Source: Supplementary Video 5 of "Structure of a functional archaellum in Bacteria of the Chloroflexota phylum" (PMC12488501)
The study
Archaea move with a rotary filament called the archaellum; genes for it have been reported in some bacteria of the phylum Chloroflexota. The authors study these genes and test one cultivated species, Litorilinea aerophila, a heat-loving bacterium that forms multicellular filaments and had been described as nonmotile.

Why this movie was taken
It is one of seven time-lapse videos of live L. aerophila used to examine cell behaviour. Cells from a semi-solid agar motility plate were put in filtered marine broth, shaken at 55 °C for 90 min, diluted in prewarmed broth and filmed in a glass-bottomed dish. Single panel, inverted phase-contrast microscope, 100x oil objective, preheated to 55 °C; no fluorescent marker and no genetic change is described. Frame interval given for tracking is 0.051 s; exported at 30 frames per second; no clock is printed. Scale bar 10 µm. Thin coloured lines are probably TrackMate tracks (automated tracking, refined by hand); their colours are not explained, and whether each follows a cell is unsure.

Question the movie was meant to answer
Do the cells or filaments move in liquid, and if so, how?

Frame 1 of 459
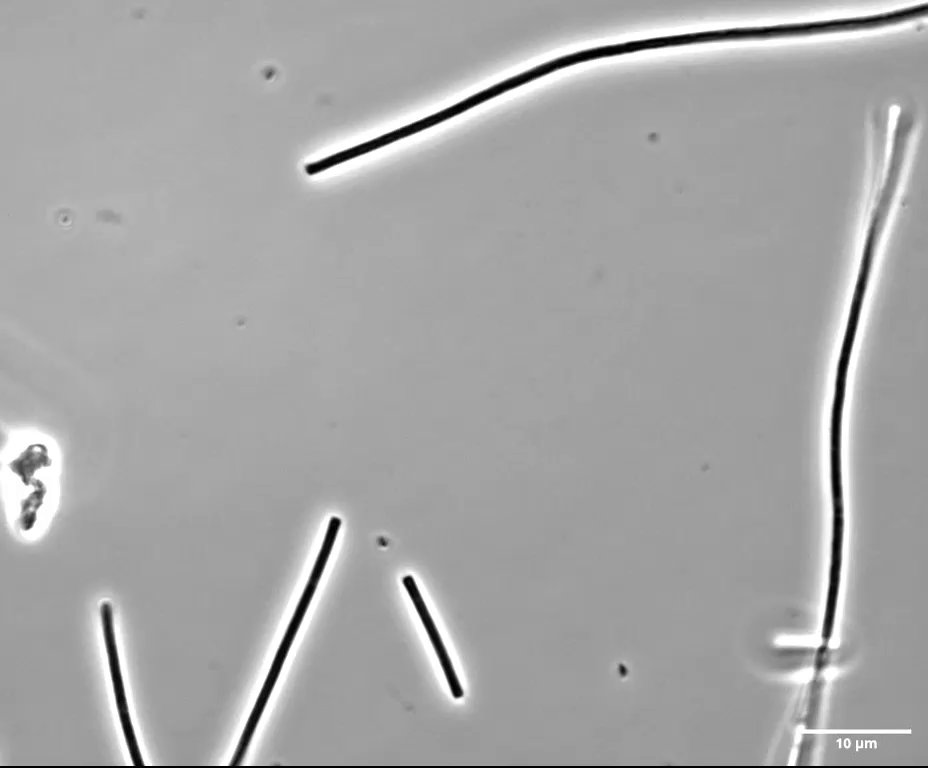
The system is *Litorilinea aerophila*, a heat-loving bacterium whose cells stay joined end to end after division, so that each dark thread is probably a chain of cells, although the septa between them cannot be made out here. The population mixes lengths: one free piece is about 11 µm long, while others exceed 50 µm and run out of view. Short pieces probably arise when chains break, and they should meet far less drag than long ones.

The experiment asks whether these chains propel themselves in liquid at 55 °C. In archaea, an ATP-driven motor at the cell envelope rotates the archaellum, a helical filament that pushes the cell through fluid. Such a filament is only about 10 nm thick, so phase contrast would not show it, and motility must be inferred from movement. Directed runs or reversals would support propulsion; jitter would suggest Brownian motion, and shared drift would suggest flow. Gliding, known in other Chloroflexota, would need surface contact.

For now, the chains lie well apart and mostly in the focal plane. The long one at the right lifts out of focus at both ends, so it is not flat against the glass, and a short, blurred object, perhaps another chain, crosses its lower part. One frame cannot show whether any is swimming.

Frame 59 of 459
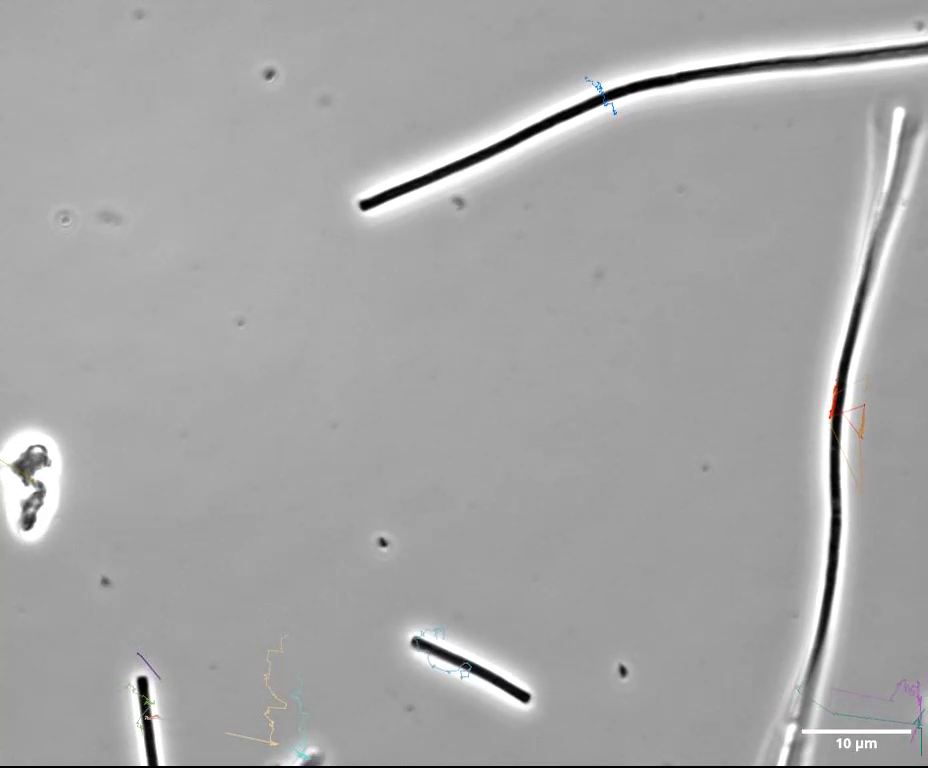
Some chains now travel and turn at clearly different rates, which points to active swimming without proving it. In about 3 s (at 0.051 s per frame), the visible tip of the middle chain withdraws roughly 21 µm, mostly along the chain's axis, and nearly leaves view. The long bent chain shifts only about 6 µm, more sideways than lengthwise, and keeps its bend, so it shows no propulsive body wave. The chain at the right hardly moves and may be tethered.

The short chain moves about 5 µm and turns about 40°, one end dipping out of focus and returning. That is rather more than I would expect from Brownian motion. The left chain's tip swings back and forth as it retreats. These three-dimensional movements argue against surface gliding and would fit archaellum-driven thrust, though no filament is visible.

Several chains share a general direction, so flow may contribute; the motionless specks may be stuck and cannot exclude it. The blurred object over the right-hand chain tumbled away, so it was separate.

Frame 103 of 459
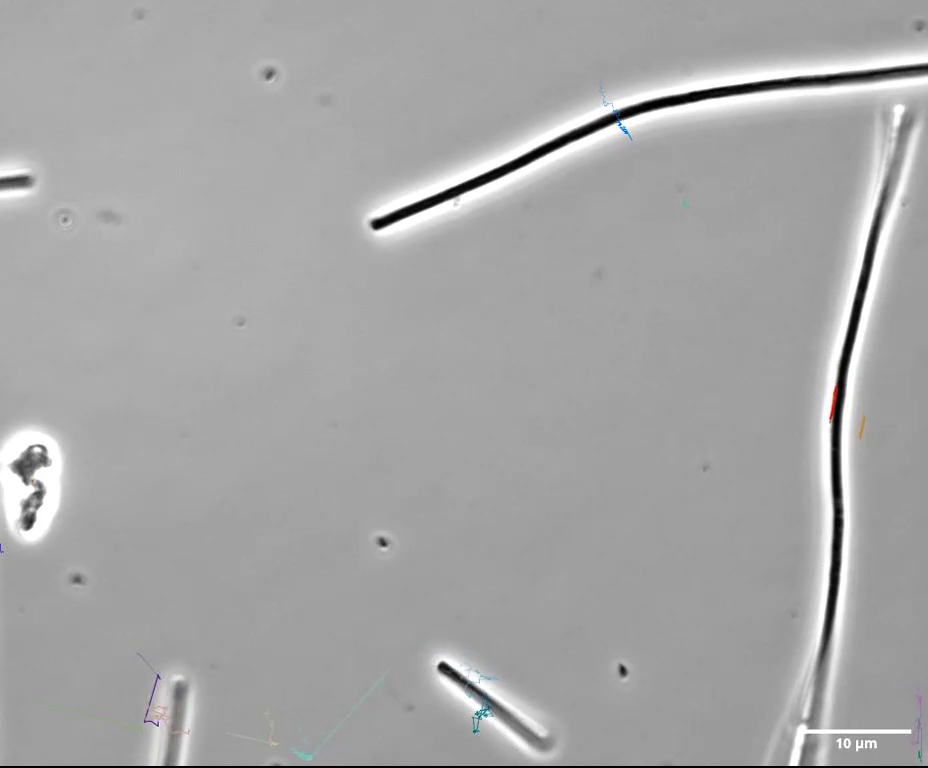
The chains now change direction individually, which strengthens the case for active swimming. Over about 2.2 s, the short chain turns roughly 27° one way, then swings back about 35° in under 0.8 s, its ends dipping out of focus in alternation. By my rough estimate, Brownian rotation of an 11 µm rod in hot water would give only 5–10° in that time. The left chain's tip swings sideways, advances about 2 µm, then draws back and blurs, so it no longer simply retreats; tilting may exaggerate the change.

A steady flow would not readily produce such unsynchronised turning. Rotary filaments changing spin direction, or several pulling unevenly, could, but neither is visible.

The long bent chain drifts only about 2 µm, still sideways with small back-steps, so drift and high drag probably dominate there. The right-hand chain stays almost in place. A new chain enters at the left, tip first, along its axis at roughly 4 µm/s, but its path is too short to judge.

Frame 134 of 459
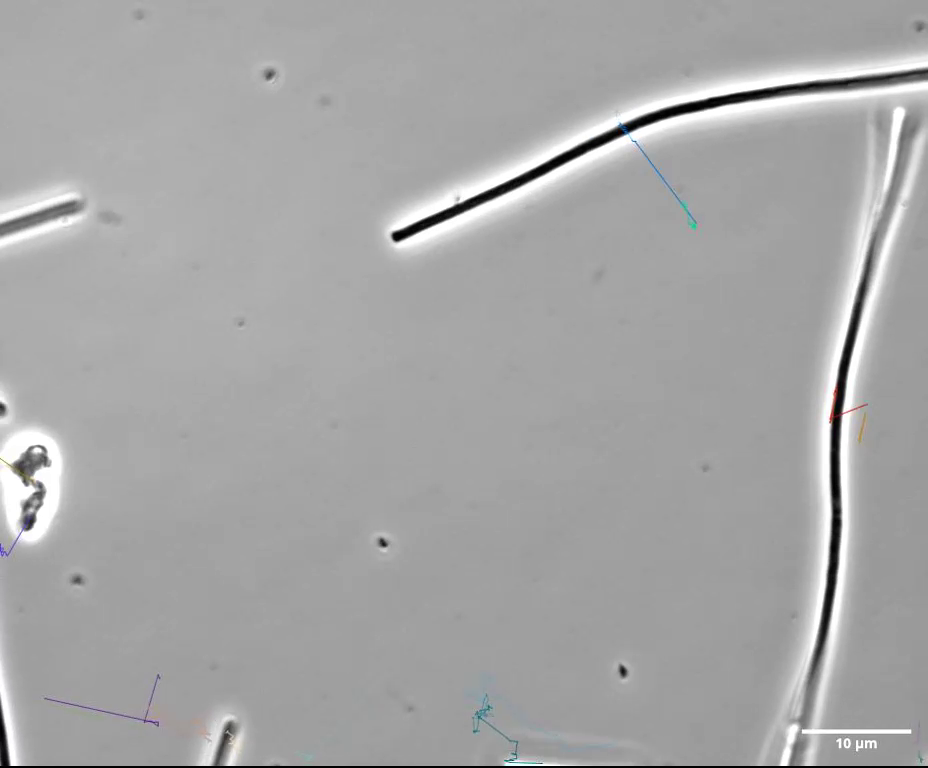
The short chain seems to turn and then travel. It rotates about 40° in 0.8 s while its centre moves only about 2 µm, then covers roughly 5 µm in the next 0.5 s, partly along its axis, and leaves view. Its contrast has inverted along its length, so it has also changed height. The chain entering from the left first hesitates, then advances about 5 µm, its axis swinging roughly 25° and partly back. The lower-left chain's tip swings as it retreats, going in and out of focus.

Separate turning still favours active thrust, probably from rotary filaments. However, all four of these free chains, including the long bent one (about 2 µm), move the same general way, and more enter from the opposite side. I should therefore give less weight to travel as evidence: flow that varies with height could explain part of the speed difference. The right-hand chain stays put. The long straight track jumping off the bent chain does not match its movement.

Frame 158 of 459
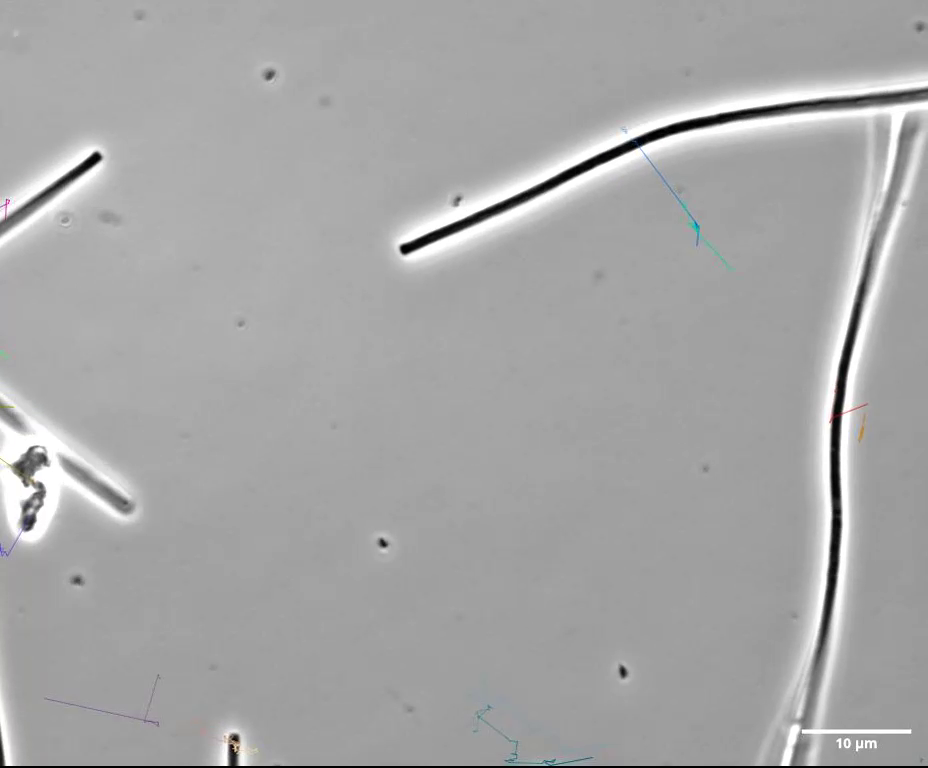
A newly entering chain gives the strongest sign of propulsion so far. Over about 1.2 s it advances tip first, nearly along its own axis, by roughly 14 µm (about 12 µm/s) in every part of the interval. It passes the debris clump without dragging it and loses focus, so it probably runs at a different height and is not gliding on the glass.

Meanwhile the long bent chain creeps only about 1 µm sideways past a speck that stays put. The upper-left chain advances about 3 µm in the first 0.4 s, stalls, then swings about 20° and comes into focus. Its late swing runs against the fast chain's heading, and the lower-left chain swings out and back as it retreats. Uniform flow would not do this; rotary filaments pushing unevenly or changing spin could.

The fast chain still follows the shared drift direction, so height-dependent flow could add to its speed. The right-hand chain stays put.

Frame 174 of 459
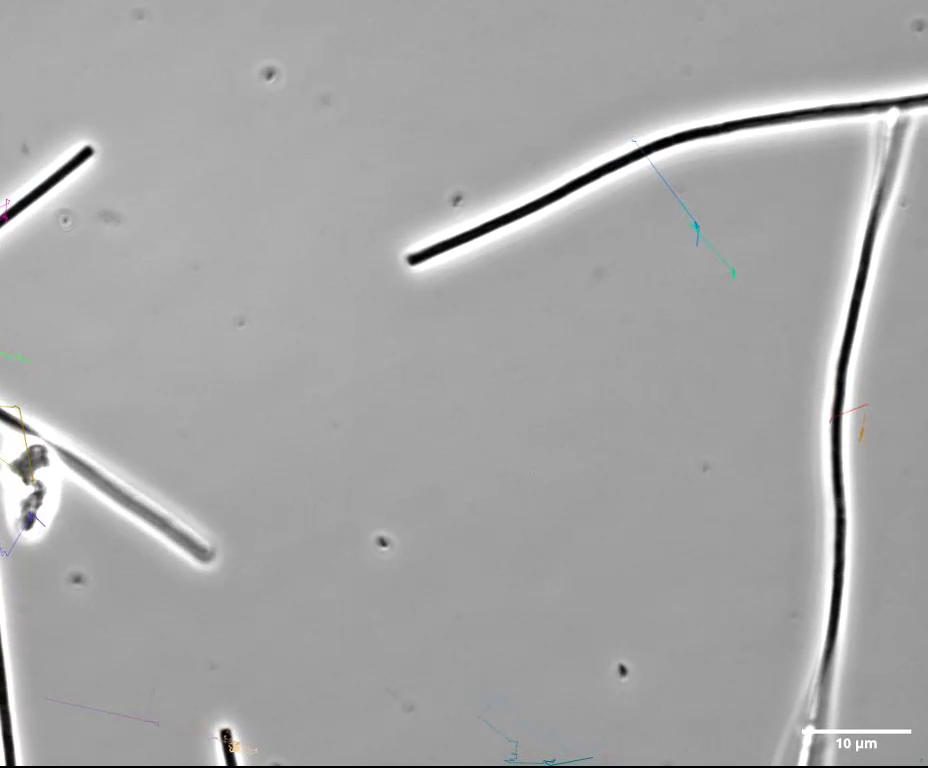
The fast chain sustains its run, which makes a brief push from a neighbour or a thermal kick unlikely. Its tip advances in every part of this 0.8 s, about 8–9 µm in all (roughly 10 µm/s, close to its earlier speed), still mainly along its axis. The tip also wobbles sideways and slips in and out of focus. A slightly bent chain counter-rotating against spinning filaments would probably look like this, but the rotation is not resolved.

The upper-left chain edges forward, then withdraws about 1.4 µm, mostly against the shared rightward drift. The lower-left chain stops retreating, and its end tilts 10–15°. These opposed movements fit separate, changing thrust better than one common flow, though the withdrawal is too short to call a reversal.

The long bent chain still slides only about 1.3 µm, keeping its shape. The right-hand chain, until now nearly still, pivots 2–3° about its middle, so it is not held along its whole length.

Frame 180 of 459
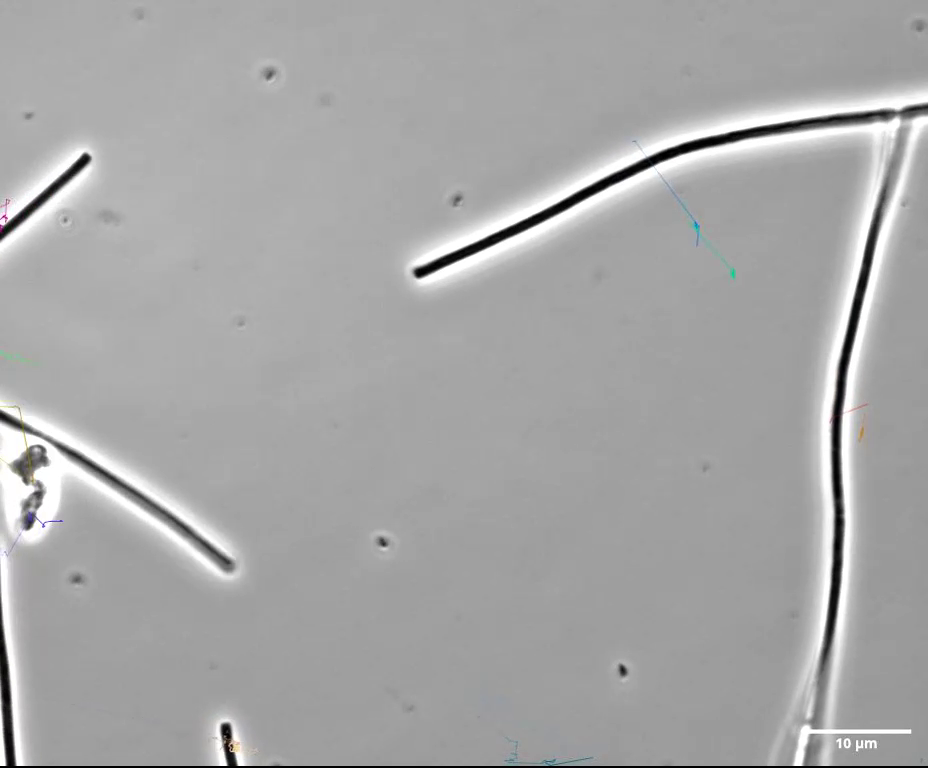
The fast chain keeps swimming forward while it seems to roll, which brings the movie closer to showing rotary propulsion. Over about 0.3 s its tip advances some 2.4 µm (about 8 µm/s), mostly in the first 0.2 s. It then swings sideways and comes sharply into focus as the forward gain stalls. The chain's slight bend appears to flip from side to side and back within this interval. A stiff, curved chain counter-rotating against spinning filaments would look like this, turning perhaps a few times per second. That fits the wobble noted before, but the bend is faint and the sampling coarse, so active flexing or uneven tilting remains possible.

The long bent chain slips about 1.3 µm sideways without changing shape, faster than in the previous interval, so its motion still looks like passive transport. The upper-left chain also shifts sideways by about 1 µm with no net advance, which weakens its earlier withdrawal as evidence of reversal. The lower-left and right-hand chains barely move.

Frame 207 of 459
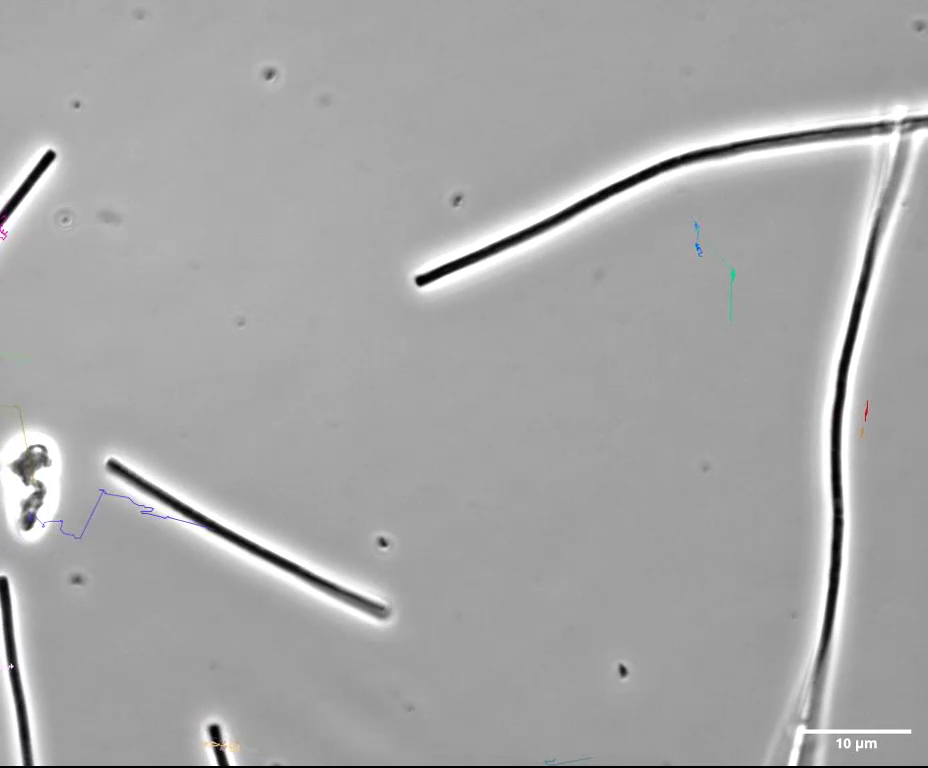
The fast chain keeps swimming, and now that both its ends are in view, the whole chain is seen to travel as one unit. Over 1.4 s its front advances about 15 µm (near 11 µm/s). Once both ends of the roughly 28 µm chain are visible, they cover similar distances along its axis, so its shape is not driving it. The chain also keeps rolling: its slight bend changes sides about five times over and back in this interval, three to four turns per second, while the bend of the long drifting chain does not change. Thrust from unseen rotary filaments, with the stiff body counter-rotating, would probably look like this.

The upper-left chain withdraws, its tip moving about 3 µm against the fast chain's heading while its axis swings some 12–15°. The lower-left chain's tip retreats, returns and swings sideways by 2–3 µm. Such opposed, unsynchronised movements weaken the common-flow explanation, though flow may still add speed. The long bent chain slips under 1 µm, and the right-hand chain stays put.

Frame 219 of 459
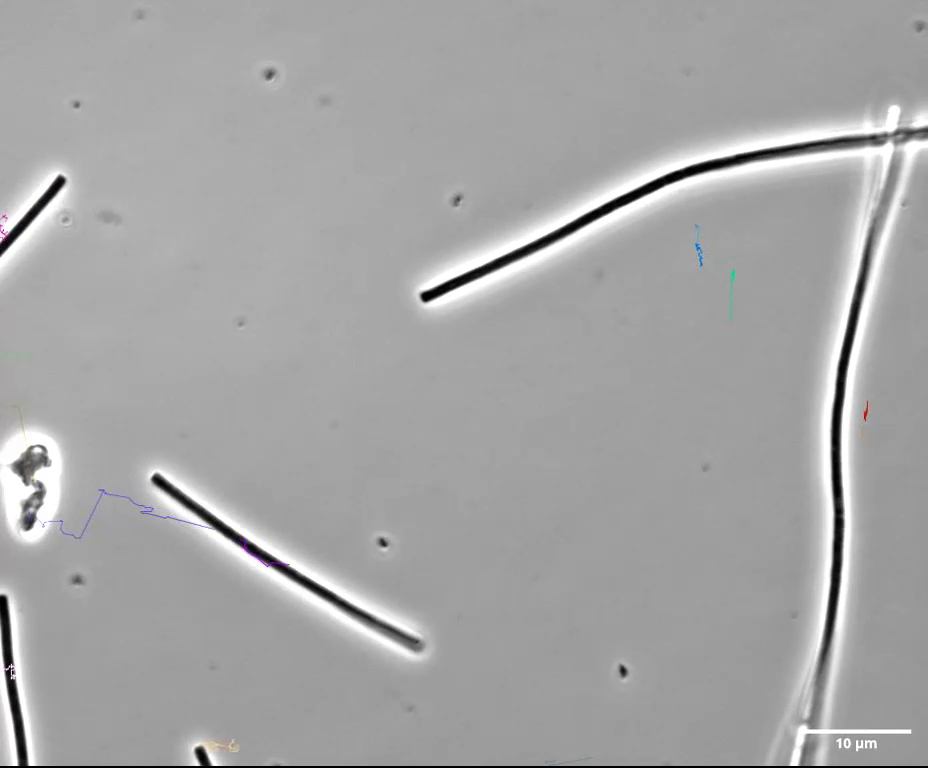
The fast chain goes on rolling as it swims, which is what rotary propulsion predicts. Its slight bend faces one side, then looks straight with the leading end blurred, then faces the other side with that end sharp, and this sequence repeats in step with a small sideways swing. Two cycles fit into 0.6 s, or just over three turns per second. A stiff, curved chain counter-rotating against unseen spinning filaments would do this. Active flexing is less likely, because the leading end's change of height runs about a quarter-turn out of step with the bend, although the sense of rotation cannot be read from this view.

The chain gains about 4 µm along its axis (near 7 µm/s), mostly in the second half. Flow also matters here: the long bent chain slides sideways about 1.5 µm, faster than before, and the three left-hand chains shift roughly the same way by 2–3 µm. Subtracting the bent chain's drift still leaves the fast chain about 5 µm/s, nearly along its own axis. The right-hand chain stays put.

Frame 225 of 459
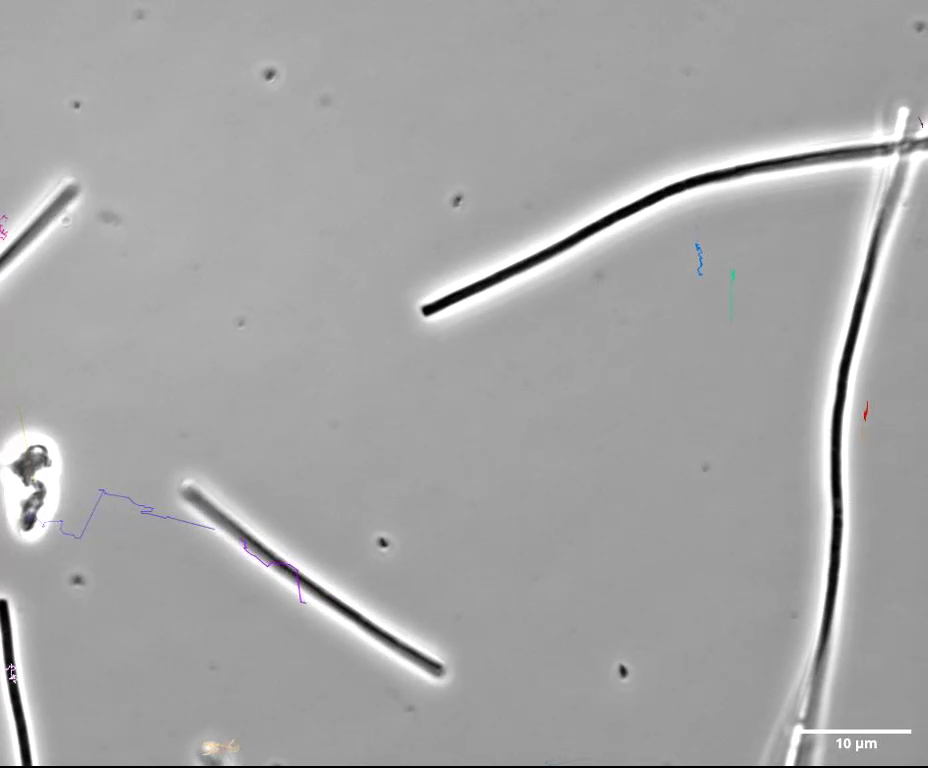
The fast chain completes about one roll while swimming, and the order of views now favours rigid rotation over flexing. Across 0.3 s its slight bend faces one side, looks straight with both ends sharp, faces the other side, looks straight again with both ends blurred, then starts to face the first side again. A curved chain turning about its long axis should do this, its ends crossing different heights half a turn apart; flexing in one plane would leave focus unchanged. This again gives about three turns per second, as expected if the body counter-rotates against unseen spinning filaments, though the direction of rotation stays unknown.

Its two ends advance about 3 µm (9–10 µm/s). The long bent chain slides sideways 1.3 µm, faster than before, but subtracting this drift still leaves roughly 6 µm/s, mainly along the fast chain's axis. The right-hand chain's upper part shifts about 1 µm where the bent chain crosses it, through flow or contact, while its lower part stays put.

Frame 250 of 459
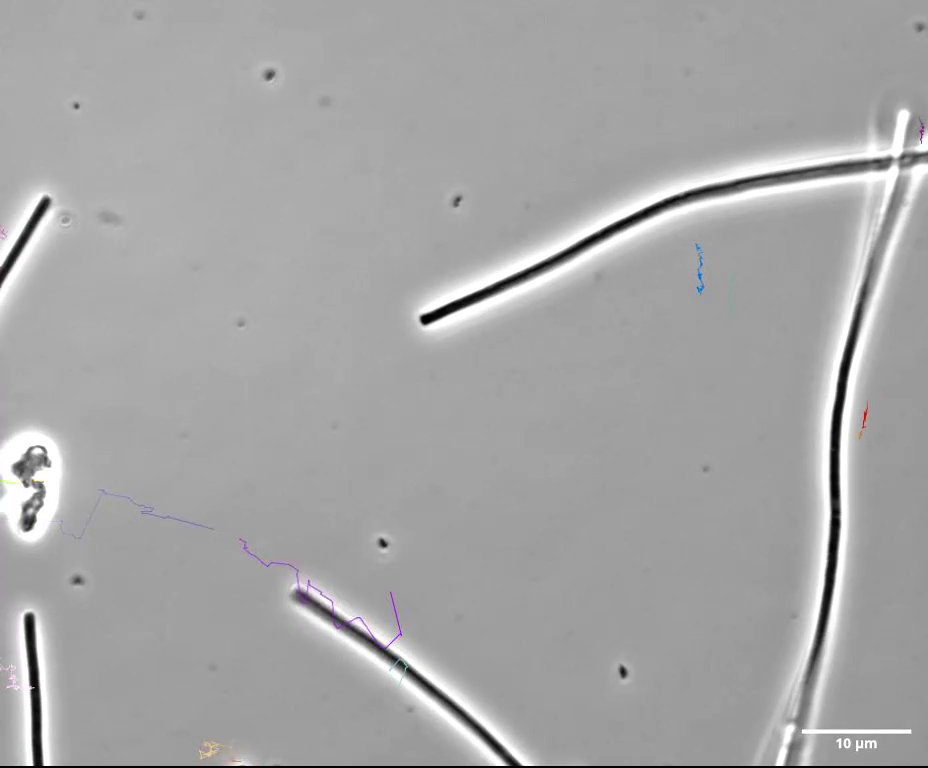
The fast chain keeps propelling itself even when the drift nearly stops, which separates swimming from flow better than any earlier interval. In the first 0.9 s or so its trailing end advances about 9 µm, while the long bent chain hardly slides sideways until it slips about 1 µm near the end. Both are partly in sharp focus then, so they lie at similar heights, and height-dependent flow becomes a weaker explanation for the speed. Over 1.3 s the fast chain gains about 13 µm (10 µm/s), mostly along its axis, and its front leaves view.

Rolling continues without a break: the bend changes sides and back four to five times, about 3.6 turns per second, so the chain moves nearly 3 µm for each turn. Passive rotation by heat should not turn a chain this long so regularly, so torque from unseen spinning filaments is the likely cause.

The upper-left chain withdraws unsteadily by nearly 3 µm, swinging about 14°, while the lower-left one shifts about 2.5 µm the opposite way. The right-hand chain stays put.

